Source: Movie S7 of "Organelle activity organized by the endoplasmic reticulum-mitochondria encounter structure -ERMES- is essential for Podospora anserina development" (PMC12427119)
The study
The authors film organelles in living leading hyphae (those at the colony edge) of strains with a thermosensitive mutation in MDM10, a mitochondrial ERMES protein, alone or combined with deletion of genes for ER-shaping proteins.

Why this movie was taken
It shows a hypha of the mdm10-1 Δyop1 double mutant, probably at 27°C; YOP1 is an ER membrane curvature protein. Green is RTN1-GFP, an endogenously tagged reticulon. In wild type it marks the peripheral ER, apical ER domains and the Spitzenkörper, a body at the hyphal tip that organizes vesicle secretion. Top panel: GFP alone; bottom: GFP over bright field (grey). The tip is at the right. Confocal imaging; the printed clock runs from 0000 to 04:59, apparently min:s, over 467 frames. Scale bar length is not stated for the movie (5 µm in the related figure).

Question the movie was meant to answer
Where is RTN1-GFP in this strain, and how does its distribution behave over time as the hypha grows?

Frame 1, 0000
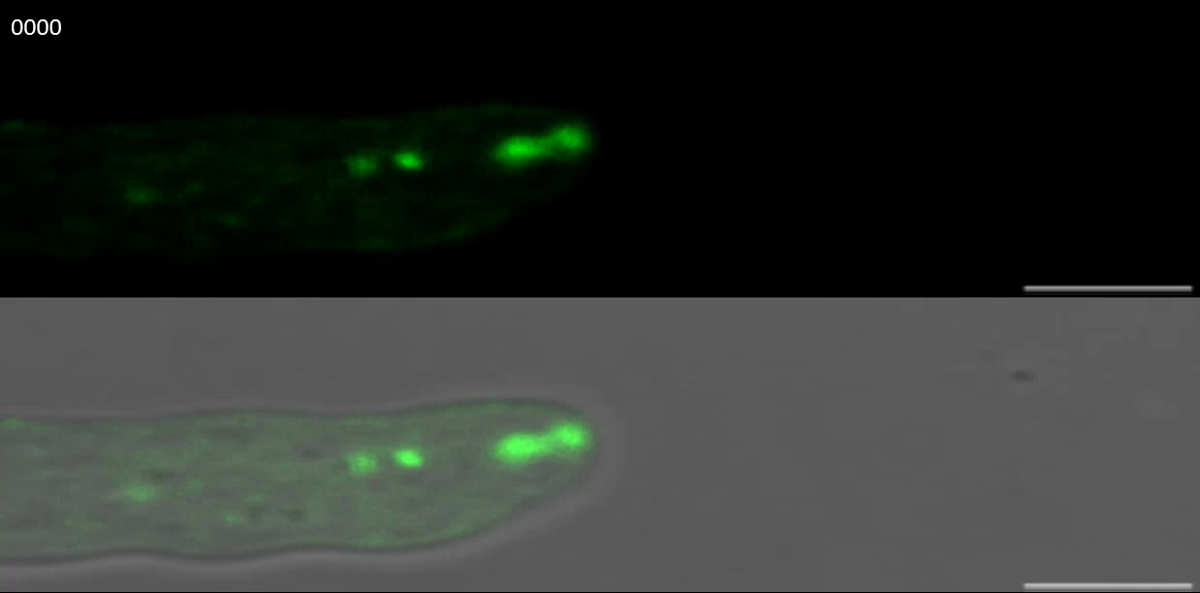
A leading hypha extends only at its apex, where secretory vesicles deliver membrane and wall-building enzymes. In filamentous fungi, the Spitzenkörper gathers these vesicles and its position helps set the direction of growth, while turgor pushes the soft apical wall outward. Behind it, the ER forms a network of tubules and sheets. Reticulons such as RTN1 and the related protein YOP1 insert hairpins into the membrane and stabilize its high curvature. MDM10 belongs to ERMES, which tethers ER to mitochondria and supports lipid transfer. In otherwise wild-type Podospora, RTN1 forms a compact spot in the core of the Spitzenkörper and broad apical ER patches; losing YOP1 alone makes such patches virtually undetectable with an ER-GFP marker, yet hyphae still grow [PMC8546617]. With YOP1 absent and MDM10 compromised, the movie probes whether RTN1 membranes still keep their place at a growing tip.

At the start, RTN1 is strongly concentrated in an elongated, two-lobed body that runs from the subapex almost to the apical membrane. It lies off the hyphal axis, toward the flank where the asymmetric tip comes to its point. Its front lobe is probably RTN1 at the Spitzenkörper. The rear lobe may be ER still attached to it, though no second marker separates them, and the usual broad apical patches are not expected without YOP1. Two compact RTN1 foci sit farther back, with a fainter one beyond, possibly clustered ER. Elsewhere RTN1 only weakly marks the cortex and cytoplasmic strands. The hypha looks intact; later frames must show whether it is growing.

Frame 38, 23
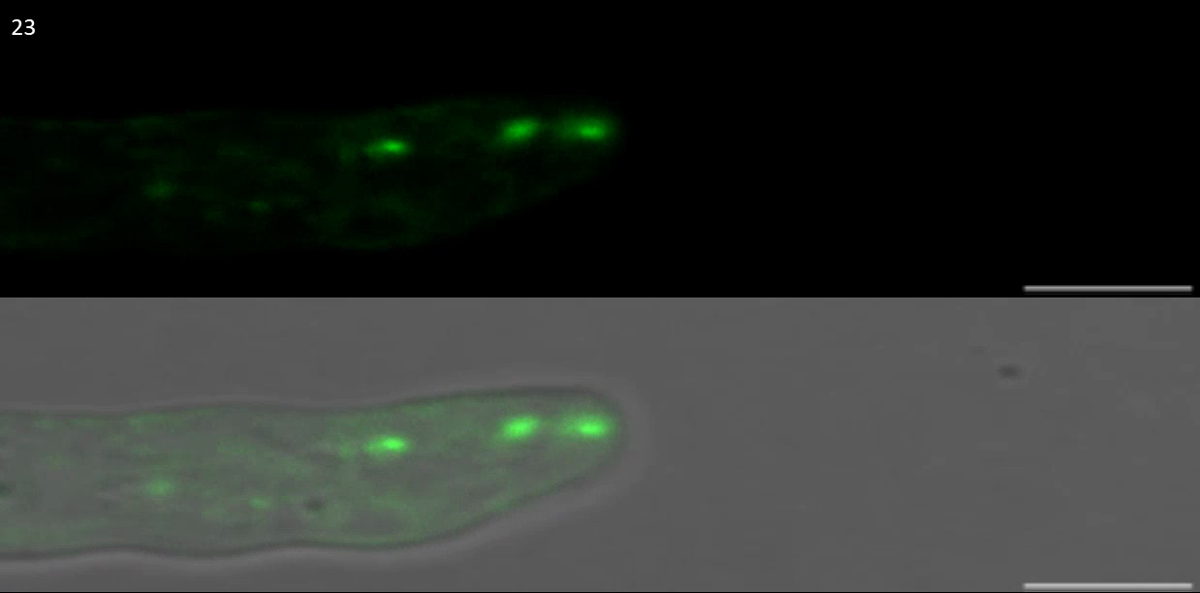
The hypha is growing: its apex advances past both the wall undulations behind it and the speck in the medium, once the slight backward drift of the field is allowed for. The gain is about 1 µm in 23 s if the bar is 5 µm, so apical secretion is working in this double mutant. The new tip forms on the flank where RTN1 is concentrated, consistent with an off-axis Spitzenkörper steering growth there.

The front RTN1 lobe keeps pace just behind the apical membrane. The rear lobe lags, the membrane between them draws out into a streak by about 16 s, and a gap then opens. This supports two domains: one held at the growth site, probably the Spitzenkörper, and apical ER less tightly coupled to it. A thin bridge could remain outside the focal plane.

Farther back, the brighter focus barely moves relative to the wall, so the tip leaves it behind, while its neighbour fades or joins it. RTN1 membranes are evidently not carried forward as one unit.

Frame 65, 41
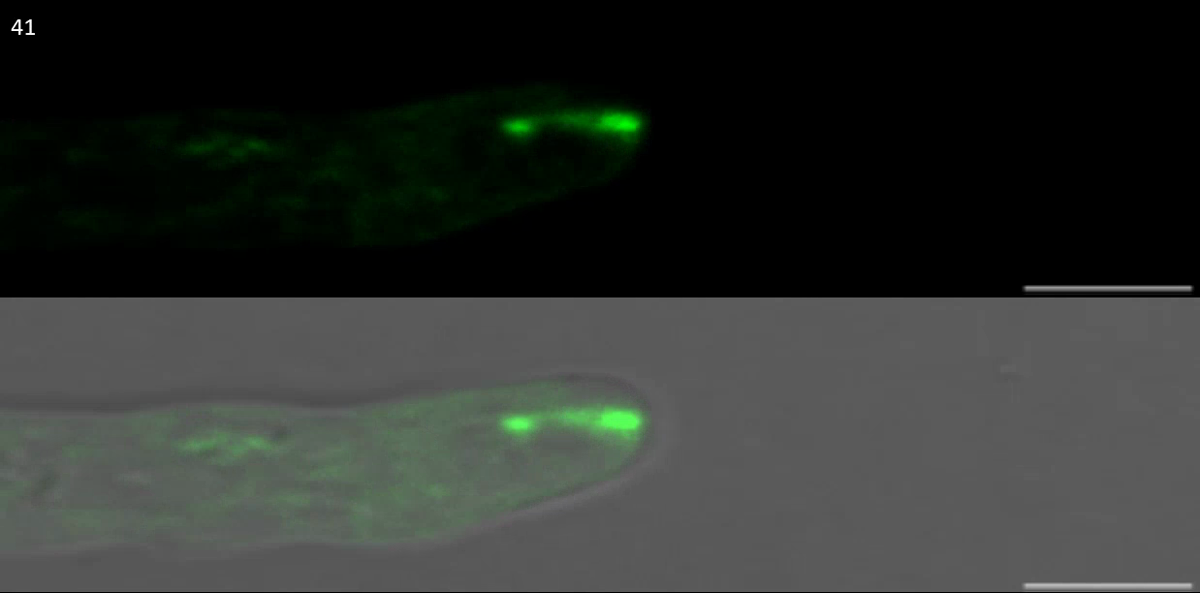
The hypha keeps extending, by about 1.1 µm in 18 s if the bar is 5 µm, so its rate is similar or slightly higher. The front RTN1 domain moves with the apical membrane while the rear one stays almost still relative to the wall, widening their separation from about 2 to 3 µm. This again suggests that only the front domain is held at the secretion site.

Both domains dim and blur until 38 s, then look sharp and bright at 41 s, joined by a continuous RTN1 strand. The wall and the speck in the medium change contrast at the same moment, so the focal plane shifted, and the brightening need not mean recruitment. The gap I described at 23 s was therefore probably a bridge lying out of plane, although reconnection cannot be excluded. Apical ER may thus be stretched between the moving tip and a slower subapical anchor.

The compact focus farther back is likewise probably out of focus rather than dissolved, while a small RTN1 meshwork, probably ER tubules, appears behind it.

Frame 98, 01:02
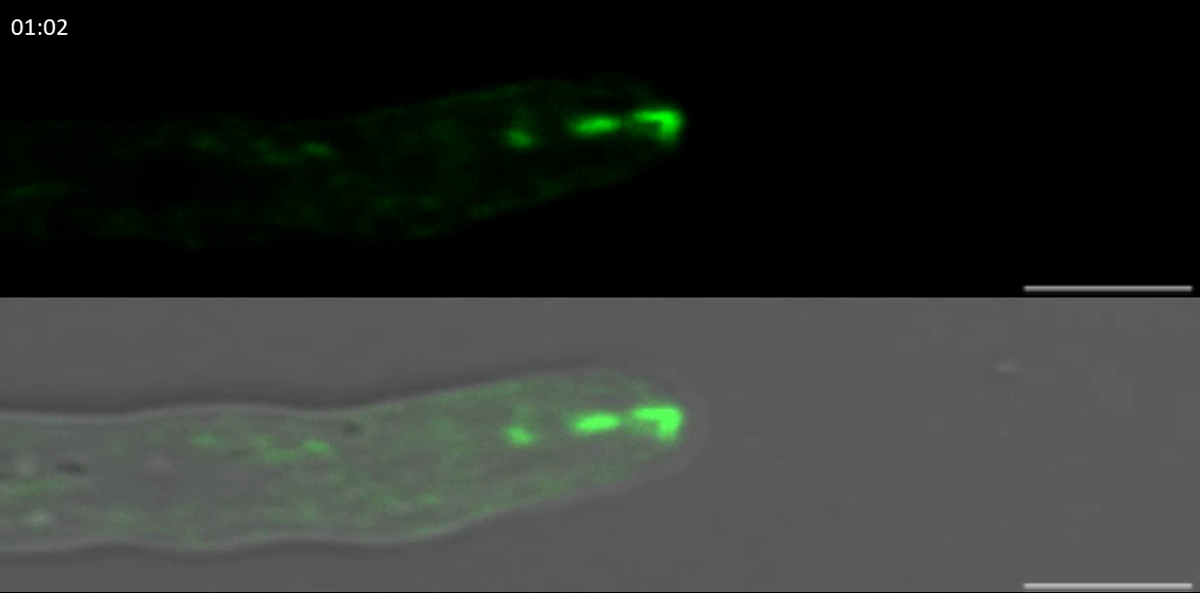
Apical secretion keeps the tip advancing, by roughly 1.2 µm in 21 s if the bar is 5 µm, much the same rate as in the last interval.

The RTN1 domains repeat their earlier sequence. The strand to the rear focus thins at 44 s and is lost by 48 s, and the focus stays behind, nearly fixed relative to the wall and dimmer. The front domain becomes a ribbon whose rear end hardly moves while its front follows the apex. It turns beaded at 59 s and by 01:02 is a rod plus an apical hook. Focus looks steadier after 44 s, so constriction is probably real here, though a thin tubule could still connect the parts. Apical ER may thus be repeatedly drawn out and left behind, with RTN1 at the growth site remaining.

The hook curves beneath the apical membrane toward the hyphal axis, possibly the Spitzenkörper or ER around it changing shape. The subapical meshwork persists.

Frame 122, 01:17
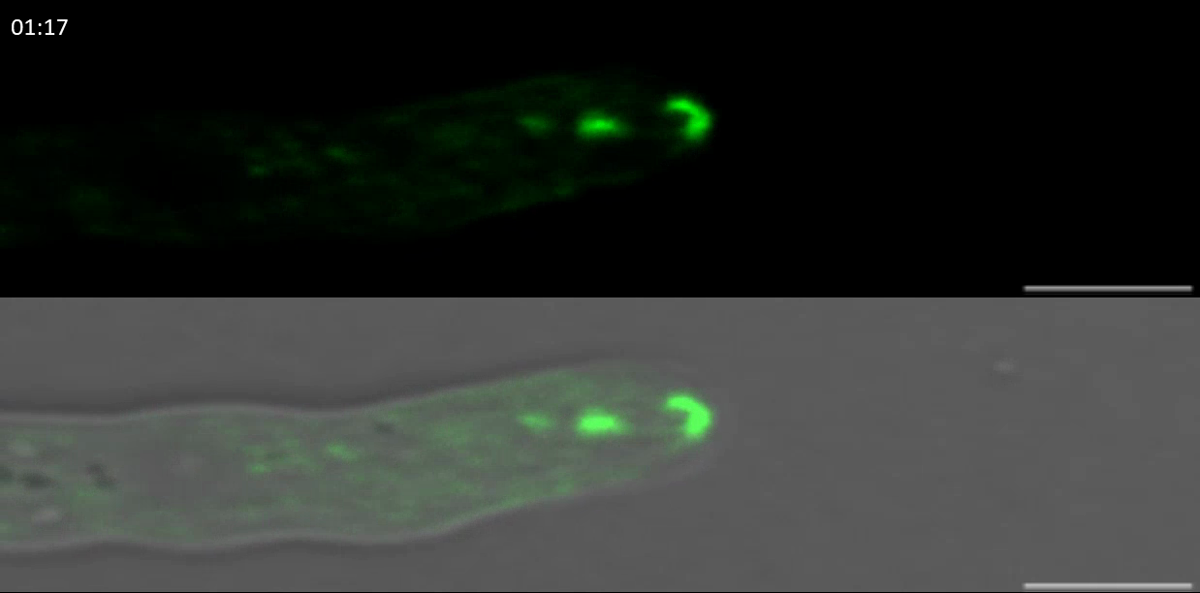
Apical secretion continues: the RTN1 cap advances about 0.85 µm in 15 s if the bar is 5 µm, at a pace similar to the last interval. The rod behind it stays nearly fixed relative to the wall. A faint RTN1 strand still joins the two from 01:04 to 01:09, so they had not separated at 01:02. The strand is lost by 01:12, and the gap then widens to over 1 µm. This looks like another cycle of apical ER being drawn out and shed, though a tubule too thin to detect could remain.

The subapical meshwork and a dark granule move forward almost as far as the tip, probably with bulk cytoplasm. The rod's failure to follow therefore suggests that it is anchored, perhaps to cortex or cytoskeleton. The fainter focus behind it creeps forward, closing on the rod.

The apical hook opens into a smooth crescent, convex toward the growing wall, perhaps RTN1 membrane cupping the Spitzenkörper's vesicle cluster.

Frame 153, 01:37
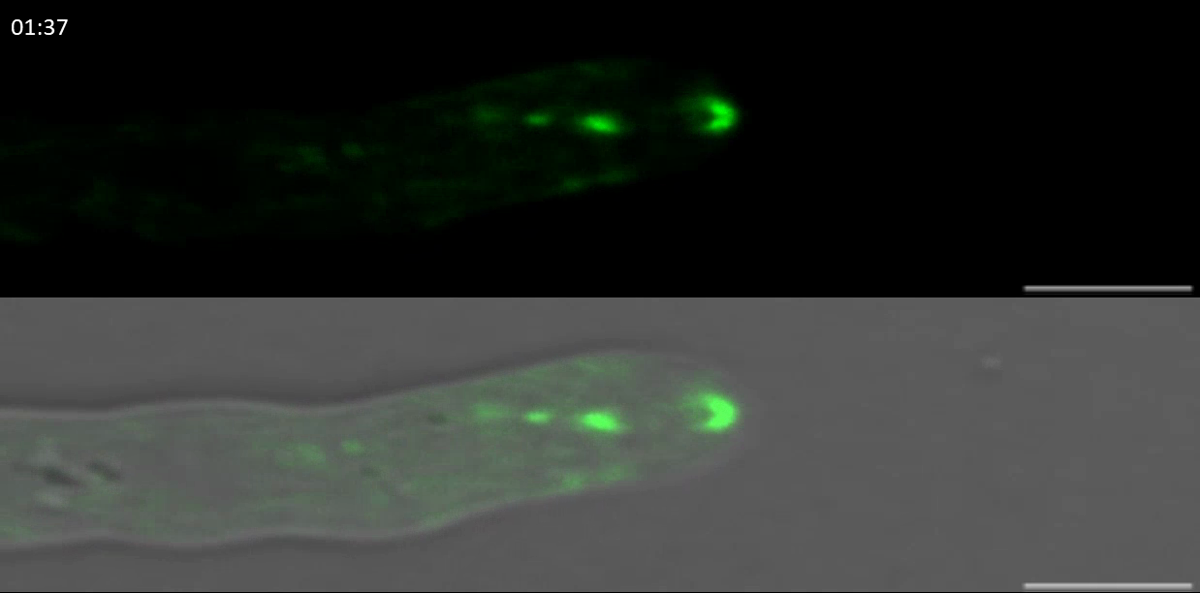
Apical growth stays steady: the RTN1 cap advances about 1.2 µm in 20 s (if the bar is 5 µm, allowing for backward field drift). Its long-armed crescent tightens into a compact cup, opening rearward, with two similar arms by 01:31. RTN1 membrane is probably held against the growth zone and excluded from a small core, possibly Spitzenkörper vesicles, but no vesicle marker tests this.

The rod shifts forward until about 01:24, slips back slightly by 01:31, then advances again, gaining only about 0.4 µm overall. It is therefore loosely tethered rather than anchored in place. A faint RTN1 strand reappears between rod and cap at 01:27–01:34, so my earlier "shedding" was probably thinning of a connecting tubule, not clear separation.

The rear focus also creeps forward, and a fainter one emerges behind it, aligned with the rod, perhaps ER clusters along a shared tubule or cytoskeletal track. A dark granule outpaces the tip, gaining nearly 2 µm, so organelle transport or cytoplasmic flow continues past these slow RTN1 bodies.

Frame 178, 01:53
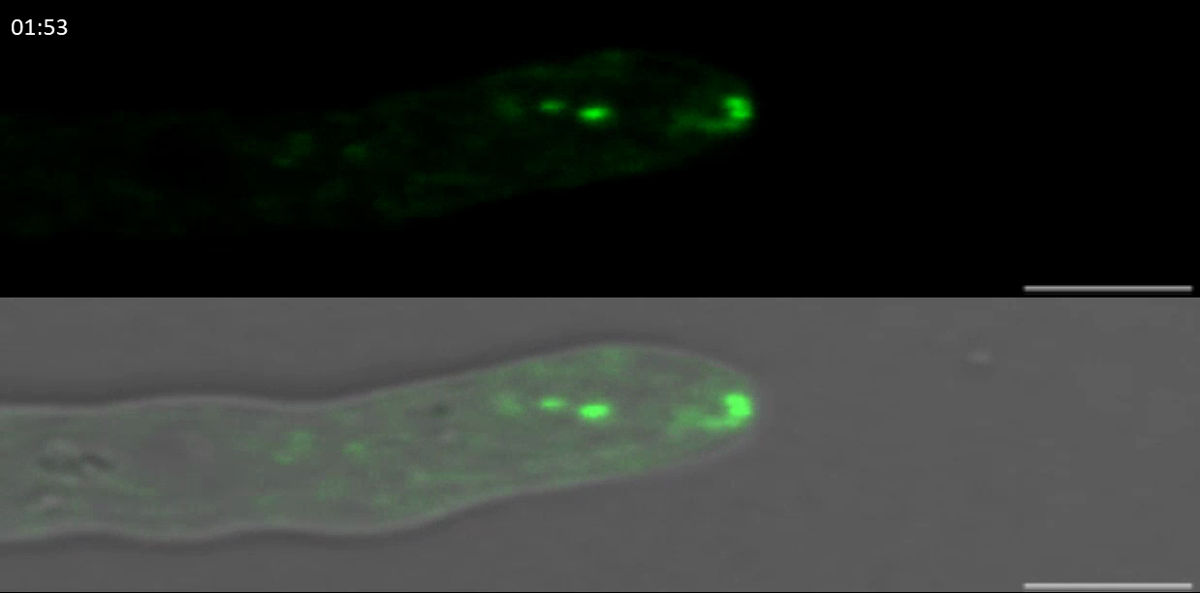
Apical secretion continues at a similar or slightly lower rate, with the RTN1 cap advancing about 0.75 µm in 16 s (bar taken as 5 µm, drift removed). The cap is changing shape as it moves. One arm of the cup lengthens from about 01:45, the front becomes two-lobed by 01:48–01:51, and by 01:53 a compact hook trails a faint tail along the flank opposite the earlier offset. The rear of this tail has hardly moved relative to the wall, so another stretch of apical ER is probably being drawn out as the tip leaves it behind, this time along a different path, not toward the rod.

The rod gains only about 0.2 µm, so its gap to the cap widens, with no clear connecting strand. The focus behind it creeps forward, then jumps about 0.5 µm toward the rod after 01:51. This stepwise move suggests transport along a track or pulling by a shared tubule, although a different ER cluster entering the focal plane could look the same.

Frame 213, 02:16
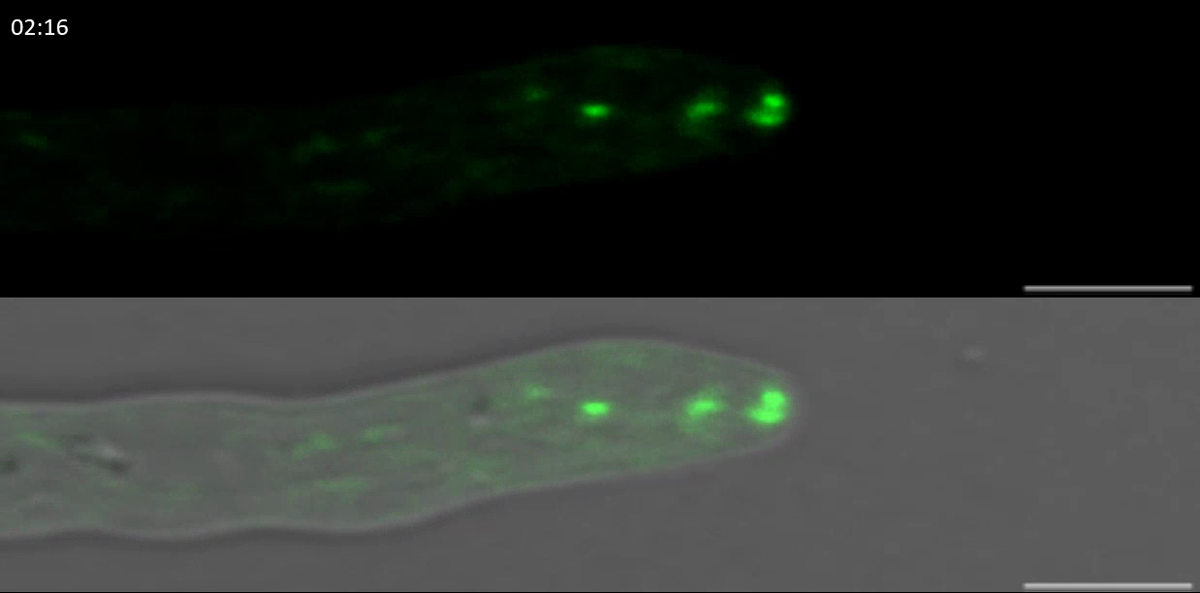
A subapical RTN1 body makes a fast run away from the tip. The focus behind the rod stays close to it until about 01:57, then leaves rearward, covering nearly 3 µm in about 2 s (bar taken as 5 µm) before it fades beyond detection. Its speed of about 1.5 µm/s is close to that of microtubule-driven peroxisomes and Woronin bodies in Aspergillus hyphae, about 1.7 µm/s [PMC9882315], and the rod and cap do not move with it. Motor transport is therefore likely and bulk flow is not, although no microtubule marker is present. The rod slips back slightly, then creeps forward again, with little net gain.

At the apex, RTN1 membrane is again drawn out and left behind, and this time it forms a new body. The tail from the cap lengthens into a nearly continuous strand by 02:01–02:04. Its beaded part parts visibly from the cap by about 02:10, stays almost fixed relative to the wall, blurs and then brightens as a compact cluster about 2 µm behind the cap by 02:16. The faint rear end of the tail shortens toward this bead, probably by recoil. The cluster lies in line with the rod, which weakens my suggestion that this tail followed a separate path.

Growth stays steady: the cap gains about 1.3 µm in 23 s, keeping two lobes around a dimmer centre.

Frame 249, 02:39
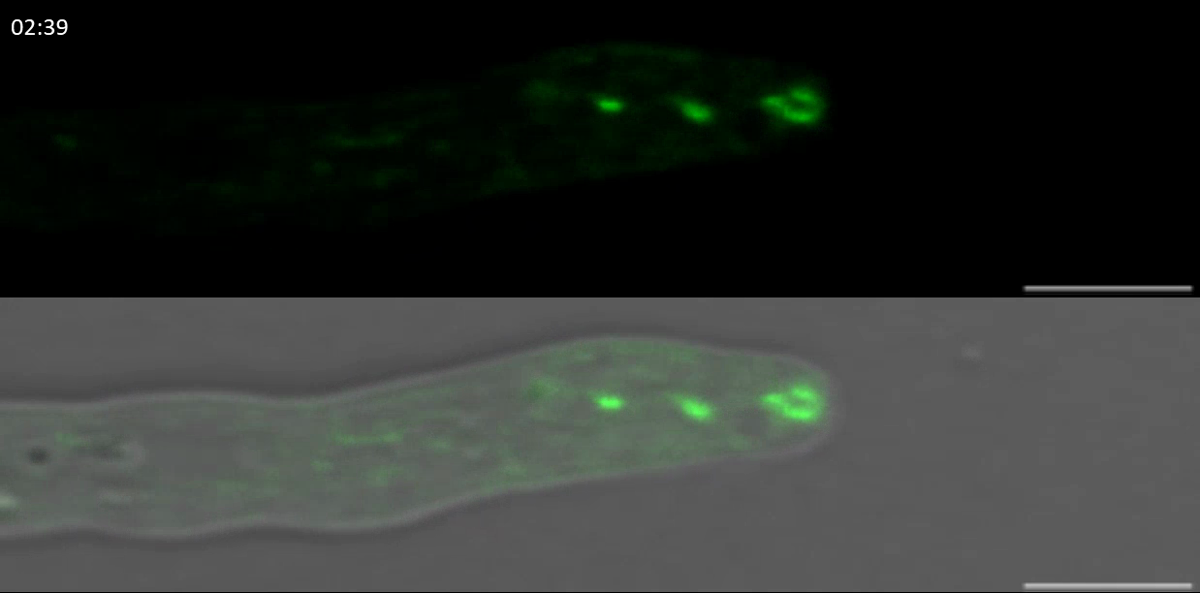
The growing apex reorganizes its RTN1 membrane into a ring without interrupting growth. The two lobes lengthen into parallel bars by 02:23, join at the front into a rearward-opening cup at 02:27, and nearly close around a dim core from 02:31. ER may be wrapping a compartment that excludes RTN1. It need not be the Spitzenkörper's vesicle cluster: in wild-type Podospora the arrangement is the reverse, with RTN1 as a spot in the core and an FM4-64-stained ring around it [PMC8546617]. An optical section through a hollow cup would also look like a ring. The cap advances about 1.2 µm in 23 s (bar taken as 5 µm, drift removed), centred beneath a blunter, more symmetric dome, so secretion is probably now spread more evenly around the apex.

A short tail trails from the ring, perhaps the start of another drawn-out strand. The cluster formed earlier persists and tightens but stays almost fixed relative to the wall, so the cap leaves it nearly 3 µm behind. The rod instead creeps forward about 0.5 µm, approaching that cluster. These bodies evidently move independently, as expected if each has its own tether or intermittent pull.

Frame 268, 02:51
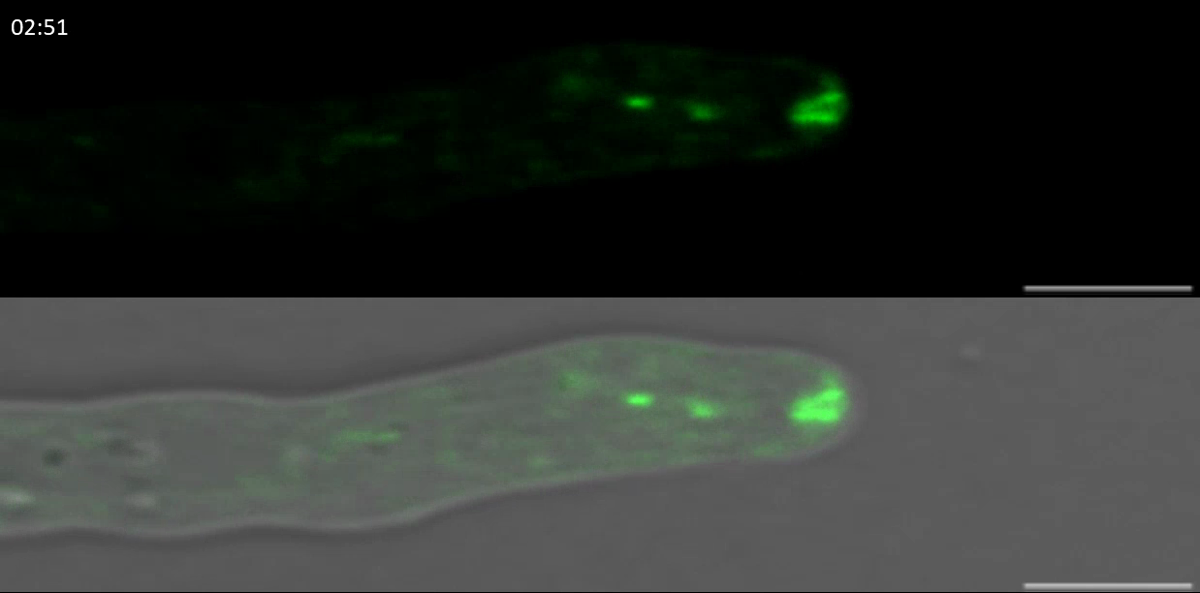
The ring of apical RTN1 membrane collapses and reshapes while secretion carries on. The tip advances about 0.65 µm in 12 s (bar taken as 5 µm), so its pace is steady. The dim core persists until 02:43 and has largely filled in by 02:45. The cap then becomes a wedge, and by 02:51 splits into two limbs, one reaching along the apical membrane toward the flank where growth was first biased. The ring was therefore a transient arrangement, and continued growth does not depend on it. Its core may have been remodelled or simply rotated out of the optical section. The cap keeps its tail short, so no new strand is drawn out this time.

The rod, almost still until 02:43, then advances about 0.8 µm, much like the subapical meshwork. It has probably slipped its tether and is carried by cytoplasm or a shared tubule. The cluster ahead gains only about 0.2 µm and dims by 02:51, perhaps losing RTN1 or leaving focus, so the rod closes on it as the cap pulls away.

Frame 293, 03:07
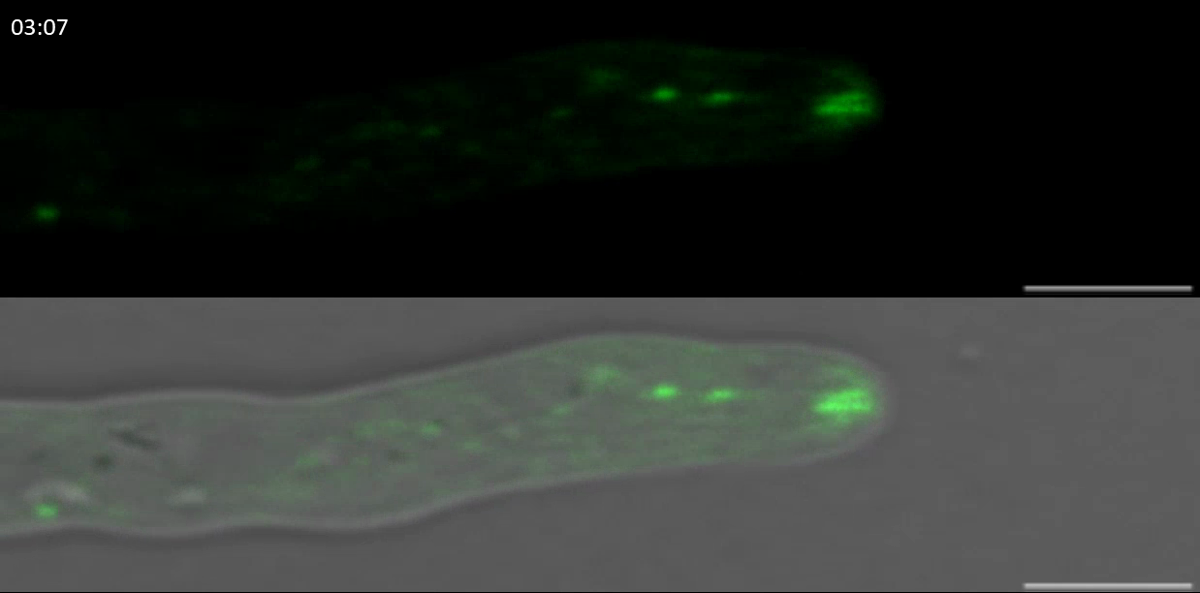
The subapical ER is now moving forward with the growing cell instead of being left behind. Apical secretion advances the tip about 0.95 µm in 16 s (bar taken as 5 µm, drift removed), and the rod gains about 0.85 µm, nearly all after 02:56. The RTN1 meshwork behind it keeps similar pace. Farther back, a newly visible RTN1 focus advances alongside pale, vacuole-like bodies. Such shared motion favours bulk cytoplasmic flow over a pull on the rod alone, supporting the idea that its tether has slipped.

The cluster ahead gains only about 0.6 µm, so the rod closes on it. It persists and sharpens into a short bar by 03:07, so its earlier dimming was probably focus rather than RTN1 loss.

The cap remains at the growth site while its forked limbs straighten into close, lengthwise bars by 03:04–03:07. A faint RTN1 arc also follows the apical membrane. The cap looks dimmer, but focus or bleaching could explain this. No strand is drawn out.

